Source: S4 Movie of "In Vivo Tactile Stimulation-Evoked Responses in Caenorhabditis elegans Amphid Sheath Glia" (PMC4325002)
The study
The authors apply touch to the nose tip of living, glued day 2 adult C. elegans and use patch-clamp recording and calcium imaging to study the amphid sheath (AMsh) glial cell and the neighbouring ASH sensory neuron.

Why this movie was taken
It is the drug-treated ASH recording. The worm is wild type (N2) carrying a transgene that expresses the calcium sensor GCaMP5.0 (shown in grey, brighter when calcium rises) from the sra-6 promoter; the paper notes that this promoter labels ASI as well as ASH. The bath contains 200 µM amiloride, an epithelial sodium channel blocker. The stated stimulus is a train of nose touches with a glass probe, 20 µm displacement, 2 Hz for 5 s. Single panel, 60x objective, with a printed label "ASH+ Amiloride, 20 µm nose touch". The first and last frames show no clock or scale bar; the frame interval and time of touch are not stated.

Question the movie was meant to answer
What, if anything, happens to the GCaMP signal in ASH around nose touch when amiloride is present?

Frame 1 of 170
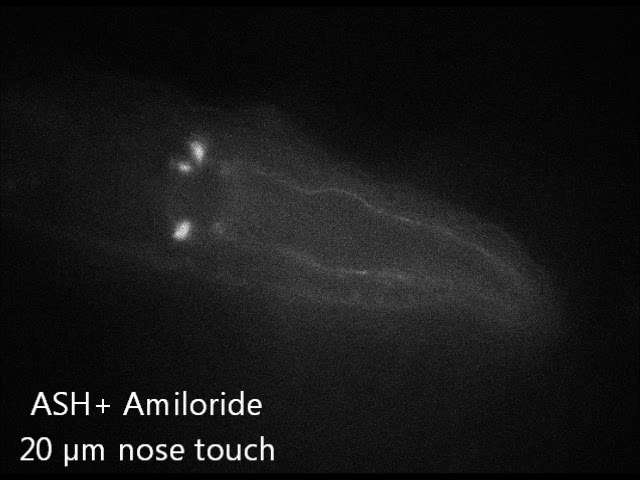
The nociceptive neurons that sense touch at the nose are probably at rest here, though one frame cannot establish a calcium baseline. ASH is one of a left-right pair of amphid neurons: each cell body sits behind the nerve ring and sends a dendrite to a sensory ending at the nose tip, where the unlabelled AMsh glial cell ensheaths it. The frame shows this layout, with three GCaMP-bright cell bodies, two on one side of the head and one on the other, and thin dendrites running forward toward the nose. Because sra-6 labels ASI as well as ASH, the paired cell bodies are probably ASH and ASI, but brightness alone cannot tell which is which. The faint patches just in front of them may be axons in the nerve ring or out-of-focus cells.

In earlier work, nose touch opens DEG/ENaC channels in ASH, including DEG-1; the resulting depolarization admits calcium, largely through voltage-gated channels, and drives backing away. Amiloride blocks many DEG/ENaC channels, so the test is whether touch can still raise ASH calcium when that current is reduced. No probe is visible. Resting brightness also reflects GCaMP expression and focus, so only a change over time will report a response.

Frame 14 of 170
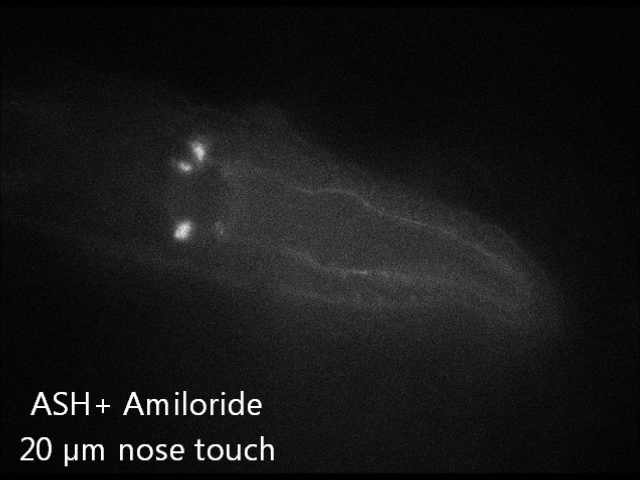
The sra-6 neurons hold a steady calcium level over this stretch. All three cell bodies keep their GCaMP brightness to within a few percent, with no change in sharpness, and neither dendrite shows a brightening along its length.

The nose keeps its outline and the dendrites keep their course, so there is no sign that the probe has indented the tip. The steadiness therefore probably describes resting neurons and supports the earlier reading of rest, but it does not yet show that amiloride blocks the touch response. It does suggest that, with the drug already in the bath, ASH is not firing repeated large spontaneous calcium transients. This gives a flat baseline against which a touch-evoked rise, which in other ASH recordings develops within seconds, should stand out.

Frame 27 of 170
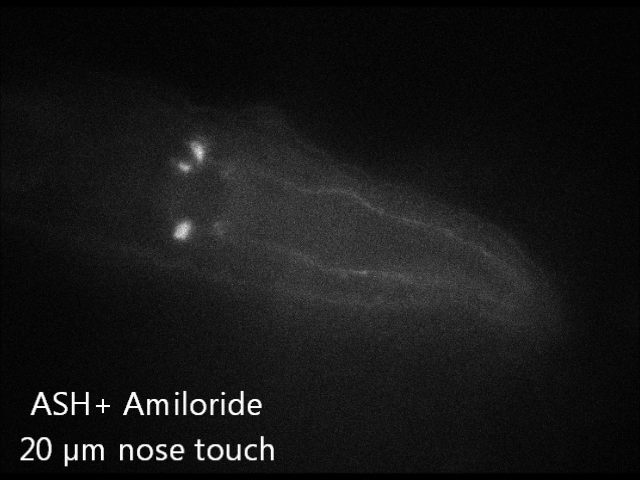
The sra-6 neurons remain at their resting calcium level. All three cell bodies keep their GCaMP brightness to within about 5%, and no rise spreads along either dendrite, so the flat baseline now extends further with amiloride present.

The head itself stays almost still: the nose keeps its outline, and the bend of the dendrite on the paired-cell side moves by no more than a trace. Slight movement of head muscle or pharynx in the glued worm would be enough to explain that, and nothing here shows indentation by the probe.

The faint patches in front of the cell bodies are matched on the two sides and keep their brightness. This pairing modestly favours axons entering the nerve ring, where ASH contacts its interneurons, although out-of-focus cells remain possible. Without a visible touch, the lack of a calcium rise still does not test the drug.

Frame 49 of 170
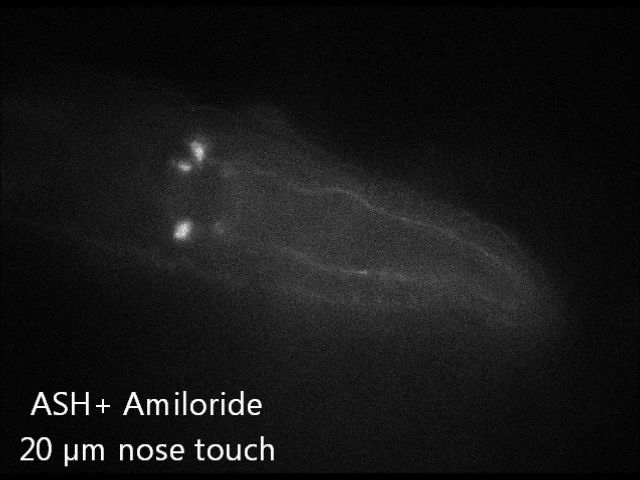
The sra-6 neurons still hold their resting calcium level. All three GCaMP-bright cell bodies stay as bright as before relative to the surrounding head tissue, and no rise travels along either dendrite.

The head makes one very small, reversible shift partway through: the cell bodies, the dendrite on the single-cell side and the body wall move slightly backward together and then return, while the bend of the other dendrite moves less. Movement shared by neurons and body wall fits a faint whole-head twitch or drift better than muscle or pharynx working locally under one dendrite. It comes with no detectable calcium rise, and the nose outline is unchanged, so a touch train cannot be placed here.

The steadiness makes frequent spontaneous ASH calcium transients less likely in amiloride. It still cannot separate a blocked touch response from a touch that has not yet come.

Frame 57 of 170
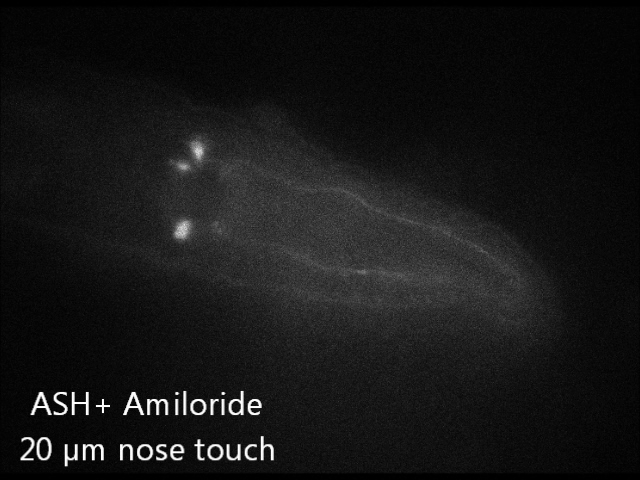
The sra-6 neurons stay at resting calcium, while the nose shows the first sign of being disturbed at the end of this interval. The larger cell bodies hold their GCaMP brightness. The leading edge of the nose retreats slightly, the dendrite on the paired-cell side becomes sharper toward the tip, and the smaller paired cell body stretches backward by more than its neighbours move, losing about 5% of its brightness. Unequal displacement of this kind fits a small tilt or strain of the head through focus better than calcium entering the dendrites, which should brighten them without moving tissue.

The retreating edge makes a first push by the probe plausible, though a muscle or pharyngeal twitch could also do it and no probe is visible. The recording holds a new image only about every fourth frame, so how sudden the shift was cannot be judged. If this is touch, somatic calcium has not yet risen, and the following images will be the informative ones.

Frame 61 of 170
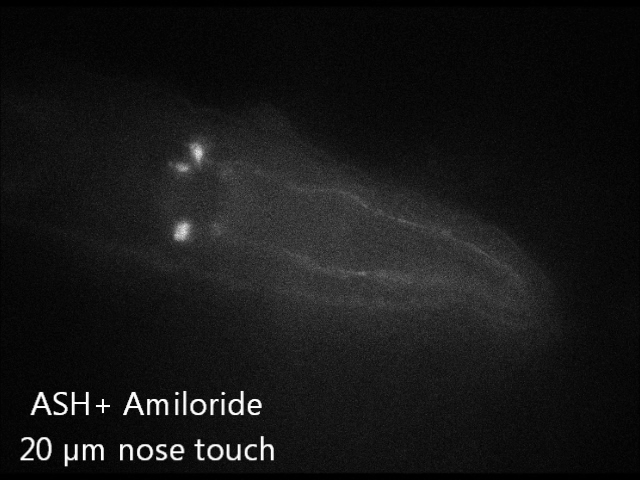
The sra-6 neurons show no clear calcium rise as the head shifts again. Between one recorded image and the next, all three GCaMP-bright cell bodies and both dendrites move slightly the same way, toward the side with the single cell, and the nose edge stays a little behind its earlier line. The larger paired cell body now tapers more clearly toward its neighbour, while a patch in front of the pair sharpens. These changes fit a small sideways shift and refocusing of the whole head better than calcium entry, because the two larger cell bodies rise by only a few percent, within their earlier range, and neither dendrite brightens along its length.

Two shifts in consecutive images, with the nose edge set back, make the probe's push somewhat more likely, but muscle or pharyngeal twitching would look similar, and the probe is not visible. If touch has begun, ASH is not yet responding detectably in amiloride; the cell-body signal can lag, so a block remains unproven.

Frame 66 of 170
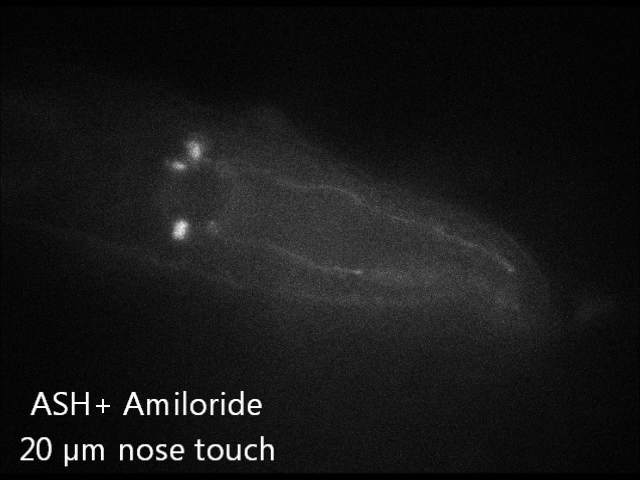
The probe has probably now reached the nose, and the sra-6 neurons still show no clear calcium rise. A faint, elongated patch lies just ahead of the nose in this one recorded image, the nose outline sits further back, and all three cell bodies and both dendrites have moved backward, the middle of the paired-side dendrite most of all. Tissue pushed backward from the tip fits an indenting probe better than a muscle or pharyngeal twitch, although the patch is too dim to identify with certainty.

The dendrite on the paired-cell side now ends in a brighter point near the nose. Local calcium entry at the sensory ending is possible, but the rest of that dendrite does not brighten, so compression or refocusing is the simpler reading. The larger paired cell body loses about a fifth of its peak brightness while the single one gains under a tenth. Neither gains light in total, so a tilt through focus explains both.

If contact has begun, it has not yet produced a detectable somatic response in amiloride; a rise could still follow.

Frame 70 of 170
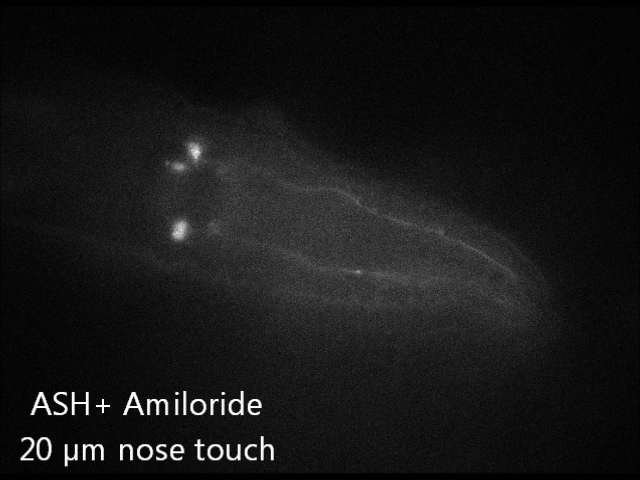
The probe has probably lifted off, and the head recovers only in part, with still no clear calcium rise in the sra-6 neurons. In the next recorded image the faint patch ahead of the nose is gone, part of the tip rounds forward again, and the dendrite on the paired-cell side straightens toward the nose. The cell bodies and the middle of both dendrites stay displaced backward. Partial recoil fits stiff cuticle springing back sooner than the softer tissue behind it, or a worm that slid slightly in its glue. At 2 Hz the train is probably too fast for these images to show each push.

The bright point at that dendrite's end disappears with the patch, which favours compression or focus: in the untreated ASH recording of this study, GCaMP takes many images to fade. The larger paired cell body regains its taper and brightness, the single one returns to its earlier level, and the smaller paired one dims and smears as it is displaced, probably from defocus.

ASH has therefore probably been indented in amiloride without a detectable somatic response so far, although a delayed rise remains possible.

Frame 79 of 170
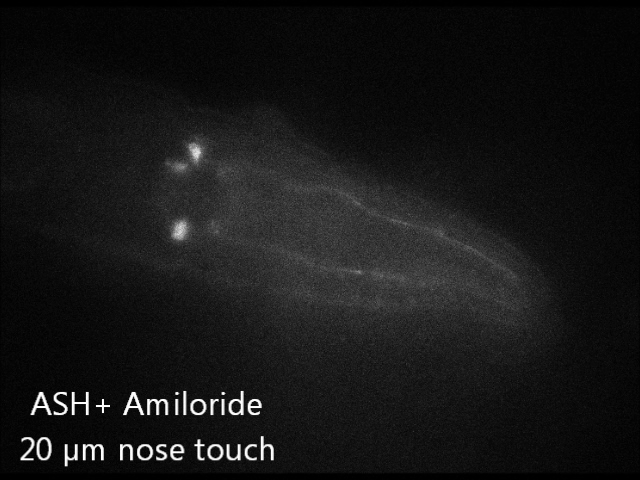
ASH shows no delayed calcium response by now, several images after the probable touch. The two larger cell bodies hold their GCaMP light: the larger paired one looks up to a tenth brighter at its peak than before touch, but its total light has not risen. Neither dendrite brightens along its length. The smaller paired cell body keeps smearing and its peak is now roughly a third below its resting level; the summed light of the pair is nearly steady, so this is probably defocus rather than a fall in calcium.

In the untreated ASH recording of the same study, the responding cell body brightens by at least half within two or three images and stays above half of that rise for about fifteen more. A response like that would be obvious here.

The head remains displaced, with a small further readjustment of the nose, and no renewed indentation is evident, so the train has probably ended. The quiet is what reduced DEG/ENaC current would predict, but weak contact could look the same.

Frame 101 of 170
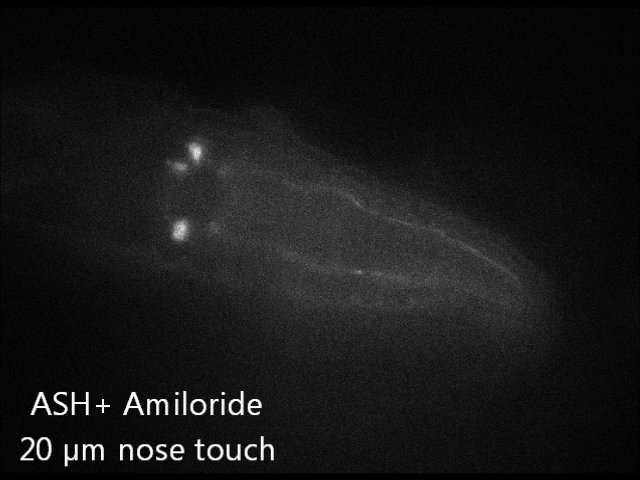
The sra-6 neurons stay at resting calcium well past the probable touch seen earlier. All three GCaMP-bright cell bodies hold the brightness they had at the start of this interval and no rise spreads along either dendrite. An untreated ASH cell body in this study would still be near its peak at this delay, so a slow somatic response to that contact is now unlikely.

The head keeps its displaced posture: the cell bodies sit slightly behind their resting places, the paired-side dendrite keeps its steeper bend, and its end looks a little hooked near the nose in the last image. The nose profile moves by no more than a trace and no probe is visible, so nothing here points to a renewed push; head muscle or pharynx could account for the small wobble.

The silence is consistent with amiloride reducing ASH's DEG/ENaC current below what is needed to drive calcium entry. However, the individual touches are still not resolved.

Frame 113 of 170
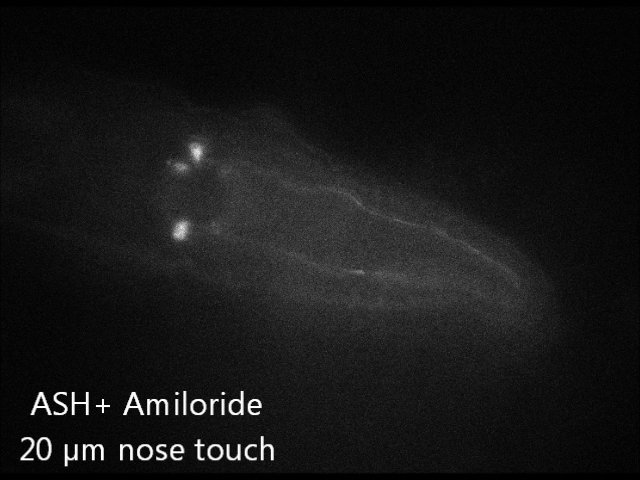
The sra-6 neurons remain at resting calcium while the head begins to relax. All three GCaMP-bright cell bodies keep about the same brightness, and no rise spreads along either dendrite, so a late response to the earlier probable contact becomes less likely still.

The cell bodies creep slightly forward, and the middle of the paired-side dendrite recovers about a quarter of its backward displacement. The dendrite can still be followed smoothly through its bend. A gradual return over many images fits viscoelastic tissue recovering from the push, or the worm easing in its glue, better than a new stimulus. The bright spot on the opposite dendrite keeps its brightness and, within image noise, its length, so it reports no local calcium change.

With no probe or repeated indentation visible, this quiet stretch adds little to the case for an amiloride block. It shows that slow changes of posture do not bring detectable calcium into these neurons.

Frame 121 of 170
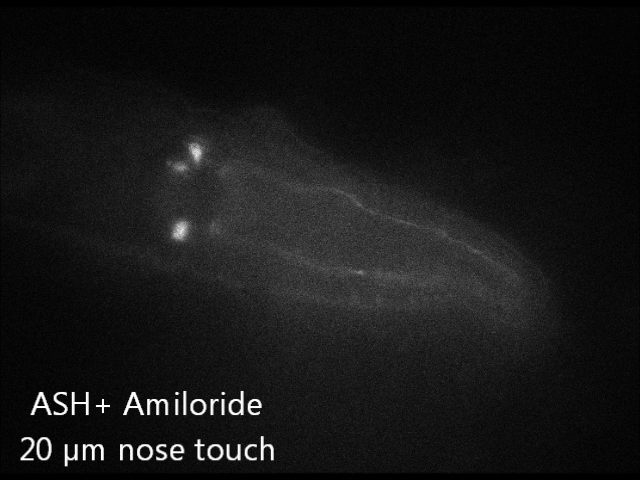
The sra-6 neurons stay at resting calcium, with only slight movement of the head around them. All three GCaMP-bright cell bodies keep about the same brightness, and neither dendrite brightens along its length.

The slow forward relaxation pauses: the cell bodies and the paired-side dendrite slip back by a trace, and that dendrite looks more broken toward the nose. The bright spot on the single-cell dendrite holds its brightness to within a few percent. One dendrite losing definition while the cell bodies and the other dendrite hold steady fits a small tilt through focus, probably from muscle or pharyngeal movement, rather than a change in calcium.

The nose shows no clear dent and no probe is visible, so this stretch extends the quiet period without adding a new test of amiloride.

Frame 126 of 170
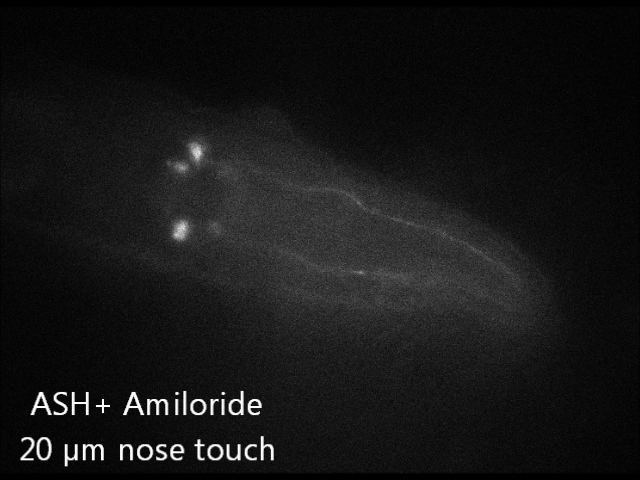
The sra-6 neurons stay at resting calcium while the head edges forward again. From one recorded image to the next, the cell bodies and the paired-side dendrite move slightly toward the nose, and that dendrite can be followed more continuously to its end, reversing the broken look of the last note. A calcium rise could make a dendrite easier to see, but all three GCaMP-bright cell bodies keep about the same brightness, and the spot on the opposite dendrite hardly changes. A slight shift through focus, from muscle or pharyngeal movement or from the continuing relaxation of the tissue, is more likely.

The nose shows no dent and no probe is visible. The quiet therefore remains compatible with an amiloride block, but this stretch does not test it.

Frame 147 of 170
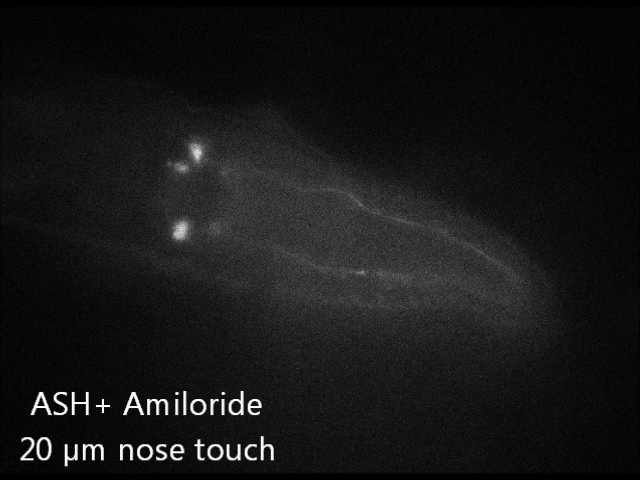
The sra-6 neurons stay at resting calcium through this longer stretch. All three GCaMP-bright cell bodies keep about the same brightness, the smaller paired one sharpening only slightly, and no rise spreads along either dendrite. The paired-side dendrite and the nose continue to drift slowly back toward their positions before touch, which fits tissue still relaxing from the push. The bright spot on the opposite dendrite stays essentially in place; its persistence without a matching change in its cell body favours a fixed thickening or a well-focused piece of dendrite over a calcium transient.

No probe or clear dent is visible, so this is probably continued rest rather than a new touch test. A delayed somatic response to the earlier probable contact now looks unlikely, although the unknown frame interval prevents putting a time on that. The silence fits reduced DEG/ENaC current in amiloride; the untreated ASH recording of this study, which brightens strongly, supports that, but it is a different worm and weaker contact here remains possible.

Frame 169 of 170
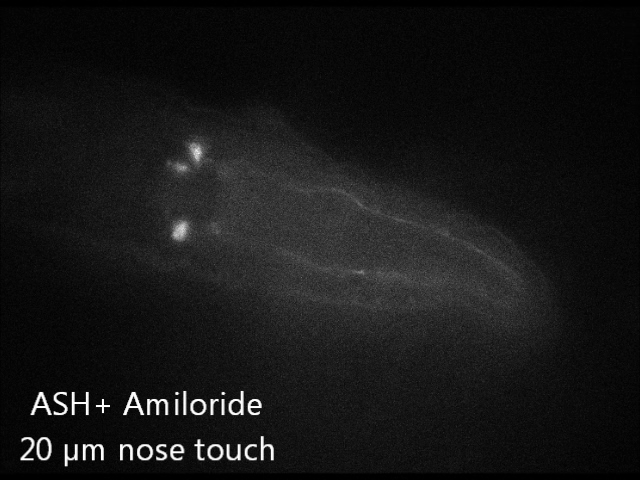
The sra-6 neurons end the recording at resting calcium. All three GCaMP-bright cell bodies keep their brightness through this interval, and both dendrites hold their course without brightening. The two larger cell bodies have lost a few percent of their light since the start, as bleaching would do. The nose has nearly regained its line, but the cell bodies still sit slightly back.

No probe or dent appears here, so the head shifts leading to the apparent indentation remain the best candidate for the touch train, and no detectable somatic calcium rise followed. The untreated ASH recording brightens by at least half after the same stated stimulus, so the simplest explanation is that amiloride reduced ASH's DEG/ENaC current, including DEG-1's, and depolarization was too weak to open voltage-gated calcium channels. In earlier work deg-1 mutations strongly cut ASH touch currents, yet deg-1 mutants and amiloride-treated worms still avoid nose touch only about 20% less than normal (PMC4281349).

A direct loss of AMsh glial sensing is less likely, because AMsh calcium still rises in amiloride in the companion recording. Weak contact or an unresponsive neuron remains possible. Touching the same worm before, during and after the drug would decide.

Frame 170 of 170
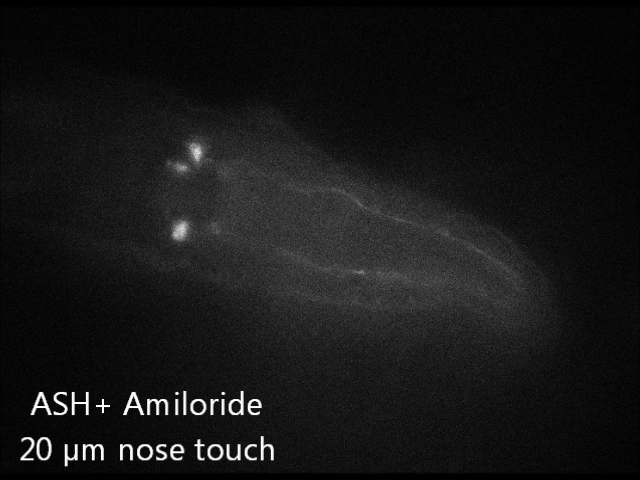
The sra-6 neurons show no change here because the last frame repeats the image before it, so ASH and its probable neighbour ASI are last seen at resting calcium. It adds no new test of touch or of amiloride, and the conclusion stays as it was: no detectable somatic calcium rise followed the probable contact. Reduced DEG/ENaC current remains the likely but unproven reason.

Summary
ASH is a nociceptor whose dendrite ends at the nose tip, ensheathed by AMsh glia. In earlier work, nose touch opens DEG/ENaC channels in ASH, and the depolarization admits calcium, largely through voltage-gated channels. Here the channel blocker amiloride is in the bath. No clock is shown, so times are frame numbers; the 170 frames hold only 40 different images, each repeated about four times.

From frames 1 to 56, three GCaMP-bright cell bodies, probably ASH and ASI, hold steady in an almost still head. From frame 57 the nose edge retreats and the head shifts. In frames 66–69 a faint patch lies ahead of the nose, which is pushed back; from frame 70 the patch is gone and part of the tip has recoiled, but the cell bodies stay displaced. This is probably the touch, though single pushes of the 2 Hz train are not resolved. Through frame 170 the tissue slowly and only partly relaxes, and calcium does not rise.

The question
The GCaMP signal in ASH shows no detectable rise around the probable nose touch in amiloride. The single cell body and the pair each lose only a few percent of their total light across the movie. After touch the larger paired cell is up to a tenth brighter at its peak and the smaller one about a quarter to a third dimmer, but their summed light does not rise, so a tilt through focus is the likely cause. The bright dendrite end at frame 66 vanished with the patch, which also favours compression or focus.

In the untreated ASH recording of this study, the responding cell body brightens by at least half within two or three images and fades over dozens. A response of that size would have been seen here. The comparison supports a block by amiloride, but it is one worm against another: touch timing is inferred, contact strength is unknown, ASH cannot be separated from ASI with certainty, and a rise of a few percent would be missed. Touching one worm before, during and after the drug would settle it.

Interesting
1. The head deforms unevenly and recovers slowly. After touch the cell bodies sit slightly back, the middle of the paired-side dendrite is displaced two to three times further, and only part of this is regained by frame 170. Viscoelastic tissue or slipping in the glue could explain it. I am confident of the movement, not the cause; tracking cuticle marks and cell bodies through graded pushes would separate these.

2. AMsh calcium still rises in amiloride in the companion glial recording, while ASH stays silent here. Glia and neuron may therefore sense touch through different channels. My confidence is moderate, since these are different worms; imaging both cells at once in the drug would test it.

3. A bright spot on the single-cell dendrite persists at nearly constant brightness. It may be a varicosity, a bend or a well-focused segment. I am fairly sure it persists, but not what it is. A calcium-insensitive fluorophore imaged in z-stacks would distinguish shape from local calcium.

